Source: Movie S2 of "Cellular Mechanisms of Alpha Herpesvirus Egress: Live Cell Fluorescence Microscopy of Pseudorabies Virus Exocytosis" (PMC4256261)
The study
The authors use live TIRF microscopy, which images only a thin layer near the coverslip, to film pseudorabies virus (PRV) particles reaching the plasma membrane and leaving non-polarized pig kidney epithelial cells (PK15).

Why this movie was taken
It is a control for where the filmed particles come from. Cells were infected with PRV 495, which lacks the capsid protein UL25; in these non-complementing cells, new capsids are assembled but cannot leave the nucleus. Green is gM-pHluorin, a pH-sensitive tag on the viral membrane protein gM, quenched in acidic vesicles and bright at neutral outside pH. Red is mRFP-VP26, marking capsids. Single two-colour panel, no printed clock or scale bar. Imaging was at 4.5-5 h after infection; the matching figure covers 13 min, so 390 frames implies about 2 s per frame (inferred). Pixel size is not stated.

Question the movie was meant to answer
When new capsids cannot leave the nucleus, what green and red signals appear at the cell surface, and do they appear together?

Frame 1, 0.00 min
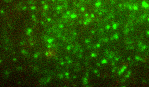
The ventral membrane of an infected PK15 cell already carries abundant viral membrane protein but almost no capsid signal. In PRV infection generally, VP26-decorated capsids assemble in the nucleus, cross the nuclear envelope with the help of UL25, and bud into gM-bearing membranes of the trans-Golgi or endosomal system. The resulting vesicles carry enveloped virions to the plasma membrane and fuse with it. Their acidic lumen keeps gM-pHluorin quenched until the fusion pore exposes it to neutral medium, so exocytosis should appear as a sudden flash. Infected cells also release capsid-free light particles and other gM-containing cargo by similar routes.

Without UL25, new capsids should stay in the nucleus, beyond the TIRF layer. The experiment therefore asks whether gM still reaches the surface alone, and whether any capsid accompanies it.

Here, many compact gM-pHluorin spots stand out over a diffuse haze, probably gM spread in the plasma membrane. The spots may be light particles or gM clusters left by earlier fusions, or gM in weakly acidic vesicles; one frame cannot separate these or show when they arrived. mRFP-VP26 is faint and mostly diffuse. One weak patch lies beside a gM spot, but it is too blurred to call a capsid.

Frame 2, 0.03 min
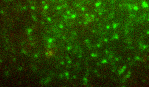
Over about two seconds, most of the gM pool at the ventral membrane holds its place. Nearly all the gM-pHluorin spots reappear at the same sites, as expected for particles or gM clusters held at the surface or for docked vesicles, rather than cargo in fast microtubule transport.

The clearest local change is a compact gM spot where there was only a diffuse patch before, just above and beside a persistent spot. A small vesicle may have fused or moved closer to the membrane, or mobile gM may have gathered there. It is no brighter than its neighbours and carries no evident mRFP-VP26, so I would not yet call it exocytosis. Many spots, including a cluster in the upper part of the cell, are dimmer, and bleaching or small focus shifts could explain this.

The weak VP26 patch beside a gM spot persists, so it is not single-frame noise. It could be incoming capsid material, VP26 not in capsids, or autofluorescence.

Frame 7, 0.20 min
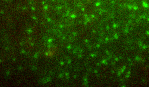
The gM at the ventral membrane remains largely anchored over these ten seconds, and no site shows the abrupt, lasting brightening expected when a fusion pore neutralizes an acidic vesicle. Most gM-pHluorin spots keep their positions while flickering in brightness.

Two compact gM spots, one in the upper middle of the field and one just beside a brighter neighbour further right, fade over several frames. That neighbour stays comparatively bright, so uniform bleaching or a general focus shift is not the whole explanation. Their gM may be spreading into the plasma membrane, or the structures may be leaving the TIRF layer or re-acidifying after uptake. Nothing here separates these options.

The broad mRFP-VP26 patch stays in place with no sign of directed transport. A much smaller, dim VP26 spot shows beside a gM spot for only two consecutive frames (0.10 and 0.13 min). It could be a particle passing through the TIRF layer, but it is too weak to call a capsid and is offset from the gM.

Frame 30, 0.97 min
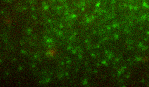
The infected cell now gives its best candidate so far for capsid-free exocytosis. Near the right edge of the field, a site with no distinct gM-pHluorin spot at 0.33 min carries a dim one from 0.47 to 0.60 min, more than doubles within about two seconds at 0.63 min, peaks at 0.70 min, then fades almost to background by 0.97 min. A docked, partly quenched vesicle opening to neutral medium and losing gM into the plasma membrane would fit, as would a light particle released and drifting off. A vesicle that only visited the TIRF layer is also possible. No distinct VP26 spot accompanies it.

Many older gM spots stay in place but dim, probably partly through bleaching, with some gM perhaps dispersing.

The VP26 patch beside the gM spot strengthens, and broad, faint patches show near the left and right edges. They are blurred, so probably deeper or non-particulate VP26 rather than single capsids arriving for release.

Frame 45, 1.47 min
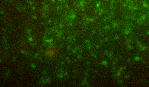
The infected cell gives a second, cleaner candidate for capsid-free exocytosis. On the left side of the field, just below an older gM spot, a compact gM-pHluorin spot is absent through 1.34 min, fully bright by 1.37 min and still there at 1.47 min. Appearance within about two seconds, without a visible approach, fits a quenched vesicle opening to neutral medium, with its gM or a light particle staying at the site. A less acidic vesicle arriving from deeper in the cell would have to come up and stop within the same two seconds. It carries no distinct VP26 signal. A gM patch that brightens at upper right only at 1.47 min is too recent to judge.

Many older gM spots continue to dim or blur, consistent with bleaching plus some dispersal.

The VP26 patch beside gM persists in place, while those near the left and right edges fade. Faint VP26 signal near gM on the right at 1.47 min is too weak and brief to call capsids.

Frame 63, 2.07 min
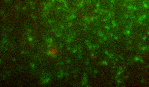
The infected cell probably delivers another load of gM without a capsid. In the right half of the field, a site with only faint gM-pHluorin at 1.47 min becomes bright and slightly elongated by 1.57 min, is dimmer and more spread by 1.67 min, and then keeps a weaker gM patch through 2.07 min. A quenched vesicle opening to neutral medium, with some gM spreading into the plasma membrane and some staying behind, would explain this. A less acidic vesicle briefly nearing the membrane remains possible. No distinct VP26 accompanies it.

The candidate on the left still holds its gM after some 40 seconds, which argues against a passing vesicle and fits a retained light particle or gM cluster. The gM patch at upper right also persists, but fluctuates too much to call fusion.

The main VP26 patch dims at 1.97 min and recovers in place, offset from adjacent gM. The faint VP26 near gM on the right is gone by 1.57 min, giving no evidence of capsid delivery.

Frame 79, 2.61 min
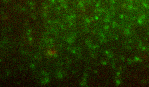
The infected cell probably delivers gM without a capsid once more. In the upper middle of the field, where gM-pHluorin was only diffuse at 2.07 min, a compact spot is present by 2.17 min. It then holds its site through 2.61 min, varying in brightness. Sudden appearance and nearly 30 seconds of retention fit a quenched vesicle opening to neutral medium, with a light particle or gM cluster staying behind. A less acidic vesicle docking there would look similar. The broad, faint VP26 haze nearby gives no distinct spot at this site.

Further right, a persistent gM spot loses its compact core between 2.51 and 2.61 min, leaving a dimmer, wider patch. Its gM may be dispersing in the membrane, or the structure may be moving deeper.

A small VP26 spot shows above the gM spots at lower right only at 2.34 min, without a matching gM flash. It could be a particle briefly entering the TIRF layer, but is not evidence of capsid exocytosis. The main VP26 patch weakens in place.

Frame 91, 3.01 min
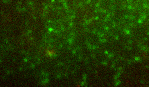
The infected cell now gives its strongest candidate yet for capsid-free exocytosis. Above the persistent VP26 patch, where gM-pHluorin is only diffuse through 2.78 min, a compact spot appears by 2.81 min at once among the brightest in the field, then holds its site through 3.01 min. Such an abrupt rise, within about two seconds and with no visible approach, fits a fusion pore neutralizing an acidic vesicle. The gM shows no progressive loss over these 12 seconds, so much of it probably stays in a light particle or membrane cluster. No distinct VP26 spot accompanies it.

The earlier candidate on the left falls to about a third of its brightness by 3.01 min, so its retention was only partial; dispersal, particle release, uptake or bleaching could explain this. A new gM spot at lower left, present only at 3.01 min, is too recent to judge.

The VP26 patch remains in place, partly overlapping gM but without a matching flash, so it still does not look like capsid release.

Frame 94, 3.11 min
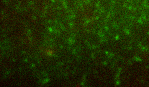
At one already-marked site, the infected cell suddenly exposes more gM, although a fusion pore is not yet established. A small gM-pHluorin spot on the right is dim from 3.01 to 3.07 min, then becomes the brightest nearby at 3.11 min, while the larger gM spot beside it has dimmed since 3.01 min. That contrast argues against a general focus or illumination change. A docked, partly quenched vesicle may be starting to open to neutral medium, or the structure may simply have moved closer to the membrane. One frame at the higher level is too few to choose, and no distinct VP26 accompanies it.

The strong candidate above the VP26 patch keeps its gM compact through 3.07 min, then dims in place at 3.11 min. Its gM may be starting to disperse, but another spot to the right dims and recovers within these same frames, so this could be flicker.

The VP26 patch stays put and blurred, still giving no sign of capsid release.

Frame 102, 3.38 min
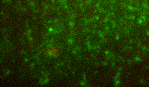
The infected cell holds gM at its surface over these 16 seconds, with no new convincing exocytosis. The strong candidate above the VP26 patch regains its compact gM-pHluorin by 3.21 min and is still among the brightest spots at 3.38 min, so its dimming at 3.11 min was flicker rather than dispersal. The lower-left spot that appeared at 3.01 min also keeps most of its gM, so it was no passing vesicle and becomes another capsid-free candidate. Retention of 20-30 seconds or more fits light particles or gM clusters staying at fusion sites, though docked vesicles with a near-neutral lumen are not excluded. By contrast, the spot on the right falls back most of the way by 3.14 min, so its sudden brightening no longer supports an opening fusion pore.

The VP26 patch becomes stronger and extends to the right from 3.28 min, leaving its peak beside the adjoining gM rather than on it. VP26 and gM therefore probably belong to separate structures here. The VP26 material may be shifting within or toward the TIRF layer, but no gM flash accompanies it, and its broad shape does not identify a single capsid.

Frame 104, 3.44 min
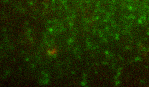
The infected cell delivers no convincing new gM to its surface in these four seconds. Existing gM-pHluorin spots keep their sites while most of them, and the diffuse membrane gM, look dimmer by 3.44 min. So widespread a drop within seconds is more likely a small focus or illumination change than many structures being internalized or re-acidified together. The strong candidate above the VP26 patch dims with the rest but stays compact, so its gM still appears held in place. A gM spot in the upper right half fades at 3.41 min and returns at 3.44 min, which is flicker rather than fusion.

The VP26 patch looks more compact at 3.44 min, its peak still to the right of the adjoining gM, with no gM flash. Faint VP26 also shows near gM at the right edge in this last frame only, too diffuse and brief to call a capsid arriving.

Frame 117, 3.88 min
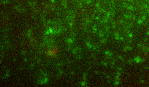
The infected cell delivers gM without a capsid in a burst, several times within half a minute. Next to the persistent gM spot at lower right, new gM-pHluorin appears at 3.48 min and stays. Nearer the lower edge, a site flashes at 3.61 min, falls to about half in four seconds and is almost gone by 3.88 min. In the right half, a compact spot appears at 3.68 min and holds through 3.88 min. Each rises from background within about two seconds, as expected when a fusion pore opens a quenched vesicle. The brief flash fits gM inserted in the vesicle membrane and diffusing away, the lasting spots gM held in light particles; both kinds of event are known in PRV-infected PK15 cells (PMC4959669). None carries distinct VP26.

The strong candidate above the VP26 patch weakens to 3.71 min, then brightens by about a third at 3.75 min and grows a lobe to one side. The rest of the field had already recovered from the dip at 3.44 min, so this is probably a second load delivered at the same place.

A small VP26 spot at lower right lasts one frame, without matching gM. The main VP26 patch persists without a gM flash.

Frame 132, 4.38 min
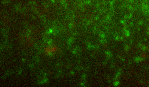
The infected cell probably adds gM without a capsid at two more sites. At the upper edge, gM-pHluorin brightens within about two seconds at 3.98 min and partly persists. On the upper right, where gM was only diffuse, a spot is faint from 3.88 min, distinct by 4.04 min and still in place at 4.38 min. This slow rise over some ten seconds fits a less acidic vesicle docking, or gM accumulating, better than one sudden fusion. Neither carries distinct VP26.

Just below, the spot delivered at 3.68 min fades by about 4.25 min while gM immediately beside it brightens and elongates, two-lobed at 4.28 min. The structure may have shifted, or a second one arrived alongside. The strong site above the VP26 patch stays compact and loses almost no brightness after its gain at 3.75 min, so gM is held there and bleaching must be slow.

A small VP26 spot at lower right appears at 4.01 min, flickers at the same place for about ten seconds, then is gone by 4.21 min. It could be an incoming capsid near the membrane, but no gM flash matches it. The main VP26 patch persists without one too.

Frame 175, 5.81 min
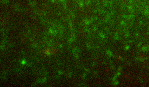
The infected cell shows gM lost from an old site and two new capsid-free deliveries. Right of centre, gM-pHluorin flares at 5.08 min in an elongated patch, halves in about four seconds and is near background by 5.25 min, as expected for a fusing vesicle whose gM diffuses into the plasma membrane (such spreading takes seconds in these cells, PMC4959669). On the lower left, a compact spot absent at 5.71 min is bright at 5.75 min and the brightest in the field through 5.81 min. A rise within about two seconds with no approach fits a fusion pore opening; how long its gM stays cannot be judged yet. Another spot in the right half brightens gradually from 5.35 min, more like docking or gM accumulation.

The strong site above the VP26 patch stays bright to 4.61 min, then falls stepwise to about half by 5.4 min, leaving a broader patch. Its gM is probably dispersing, or a particle has left.

None of these carries distinct VP26. The main VP26 patch weakens after about 5 min. A second faint, blurred VP26 patch near the right edge recurs at one place through most of this interval, and a tiny VP26 spot on the right shows only at 5.81 min; neither has a gM flash.

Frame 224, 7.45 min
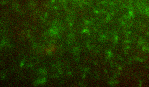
The infected cell repeatedly adds gM without capsids, at six or more sites. At the right edge, gM-pHluorin flares broadly at 5.85 min, halves in about eight seconds and brightens again at 6.09 min, then fades over the next minute, so two loads probably arrived close together. A small spot left of centre lasts about 20 seconds from 6.12 min. Another, between the strong site and the VP26 patch, appears at 6.42 min and fades over about a minute. At the upper right, a spot appears at 6.68 min among the brightest in the field, elongates and persists. Two more arise in the upper middle at 7.22 min and near the centre at 7.42 min. Nearly all rise within about two seconds, which fits vesicles opening to neutral medium; their lifetimes range from seconds to minutes.

The lower-left candidate stays bright through 6.35 min, then weakens gradually to about half by 7.45 min, as expected if retained gM disperses, bleaches, or re-acidifies after uptake.

None of these carries distinct VP26, even where gM arrived near a VP26 patch. The tiny VP26 spot on the right is gone, and the main patch stays broad and dims, still without a matching gM flash.

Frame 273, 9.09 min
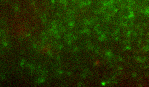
The infected cell now gives one of its clearest capsid-free exocytosis candidates. Near the lower edge, right of centre, a site at background through 8.69 min carries the brightest, most compact gM-pHluorin spot in the field at 8.72 min, and keeps that brightness through 9.09 min. Such a rise within about two seconds fits a vesicle opening to neutral medium, with gM kept in a light particle or cluster. No distinct VP26 accompanies it.

Two other deliveries behave differently. At the left edge, diffuse gM becomes bright and compact within two seconds at 7.52 min and fades over the next minute. Below the centre, gM flashes at 8.02 min, halves in two seconds and is gone within about ten, fitting gM that diffuses into the plasma membrane. At upper right, a spot brightens gradually to about 8.5 min and then fades, more like docking or accumulation. The central spot from 7.42 min declines to about half over the next minute.

A small VP26 spot appears at 9.06 min and is still there at 9.09 min, clearly separate from the new gM spot. The main VP26 patch weakens while a broad haze strengthens at upper left, probably deeper VP26 rather than capsids being released.

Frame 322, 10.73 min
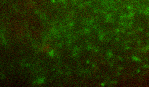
The infected cell keeps adding gM to its surface without a matching capsid signal, and material delivered earlier partly stays. The candidate near the lower edge remains bright through 9.62 min, then drops to about two-thirds but is still compact at 10.73 min. Two minutes in place argues against a brief visitor and fits a retained light particle or gM cluster.

At lower right, a gM-pHluorin spot appears within about two seconds at 9.76 min and declines to about half by 10.7 min, so fusion with partial gM retention is plausible. A smaller spot near the centre, faint from 9.7 min, more than doubles at 10.03 min and persists: perhaps a docked, partly quenched vesicle opening. Above the lower-right spot, an elongated patch brightens gradually, more like docking or accumulation.

gM also builds up beside the main VP26 patch from 9.83 min, over about six to eight seconds. VP26 was already there, does not rise in step and remains offset, so this is proximity rather than evidence of a released virion.

The small VP26 spot from 9.06 min sharpens at 9.12 min about two spot widths from where it was, shifts again by 9.16 min and is then gone. It could be one incoming capsid in transport near the membrane, or two particles in succession. No gM flash goes with it.

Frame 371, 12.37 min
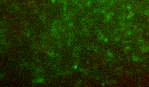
The infected cell probably delivers two more loads of gM without a capsid. In the right half of the field, beside an older gM patch, a site at background through 11.73 min carries one of the brightest, most compact gM-pHluorin spots by 11.76 min and declines in place to about half by 12.37 min. Below the centre, a second bright spot appears at 12.16 min and is still distinct at 12.37 min. Each rises within about two seconds, which fits a quenched vesicle opening to neutral medium, followed by slow loss of retained gM. Neither carries distinct VP26.

The sharpest VP26 spot so far appears separately. At the lower edge it is absent at 10.83 min, bright and compact at 10.86 min, and fades while shifting slightly until about 10.96 min, with no gM signal at all. It could be an incoming capsid passing through the TIRF layer, partly cut off by the edge of the field, but it is not an exocytosed virion.

The candidate near the lower edge fades steadily, still compact at 11.83 min, about three minutes after it appeared, and is a faint remnant by 12.1 min.

The main VP26 patch is nearly lost by 12.37 min and its adjoining gM weakens. Nearby material may have moved deeper together, but without a preceding gM flash this is not evidence of virion release.

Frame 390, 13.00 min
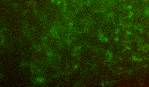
The infected cell ends the recording still holding gM at its surface, and probably adding a little, without a matching capsid. The spot below the centre stays compact but drops in gM-pHluorin brightness, leaving a remnant at 13.00 min. Fusion with partial gM dispersal would fit, as would a vesicle withdrawing slightly or bleaching. The 11.76 min candidate persists in place, dimmer, for over a minute, which favours retained gM over a brief visitor. Just to its right, a faint patch sharpens gradually, peaks at 12.70 min and remains, more like docking or gM accumulation than abrupt fusion. A gM spot at the upper edge, strengthening from about 12.83 min, is too recent to judge.

Two tiny VP26 spots near the right edge show only at 12.90 min, without a gM flash. Across the movie, gM repeatedly appears without VP26, supporting capsid-independent delivery. The brief VP26 spots could be incoming capsids, but none is convincingly released with gM.

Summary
PRV normally buds capsids into gM-bearing internal membranes, and the resulting vesicles carry virions to the plasma membrane. Acidic vesicles hide gM-pHluorin until fusion opens them to neutral medium. Without UL25, new capsids stay in the nucleus, but gM traffic can continue; such cells release light particles and no virions (PMC4959669).

The infected PK15 cell begins with many gM spots at its ventral membrane (0.00 min), which lose about half their brightness in one to two minutes. Meanwhile, new gM keeps arriving: about 30 distinct rises in 13 minutes, including those at 1.37, 2.81, 3.48-3.75, 5.75, 6.68, 8.72, 11.76 and 12.16 min. Most rise from background within about two seconds and without a visible approach, as expected of fusion. Some flashes halve within two to four seconds (3.61, 5.08, 8.02 min); other spots stay compact for a minute or more. VP26 remains mostly a broad patch that dims and is almost gone by the end, plus rare, brief small spots.

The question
When new capsids are trapped, gM appears repeatedly at the cell surface without VP26. None of the 30 or so gM rises has VP26 above background at its site. In the companion movie of PRV exocytosis (Movie S1), roughly half of a similar number of gM flashes clearly do. VP26 does appear here, but separately: a persistent blurred patch beside gM, and short-lived spots (2.34, 4.01, 9.06-9.16 and 10.86 min) without matching gM flashes. The sharp spot at 10.86 min shows that a bright VP26 particle would have been noticed.

The movie answers the question well for this one cell: the two signals appear separately. Fusion is still inferred from sudden brightening, and faint capsids could be missed. The brief VP26 spots could be incoming capsids, which this movie cannot prove.

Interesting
First, gM retention varies widely: one site halves in about four seconds (3.61 min), while another stays compact for about three minutes (8.72-11.83 min). In PRV-infected PK15 cells, freely diffusing gM leaves a fusion site within seconds, whereas light particles stay punctate (PMC4959669), so both kinds of cargo probably arrive here. Some spots hold their brightness for most of a minute, so bleaching is slow and probably not the main cause of loss. Confidence is good for the difference, moderate for the cause. Tegument labelling, brief acid pulses and correlative electron microscopy could test it.

Second, one site probably receives two loads (2.81 and 3.75 min), and several rises lie beside older spots. Across all of them, though, new sites are no closer to existing gM than chance would give, and PRV exocytosis in PK15 cells is reported as largely uniform (PMC10883806). Preferred sites are therefore not supported here, although one small field is a weak test.

Third, the VP26 patch lasts beside gM for many minutes, yet its peak is offset, and its centre creeps about two spot widths while it dims. It could be unassembled VP26, degraded incoming capsids in an endolysosome, or autofluorescence. Its persistence is clear; its identity is not. Lysosomal markers, capsid antibodies and cells infected with virus lacking mRFP would separate these.

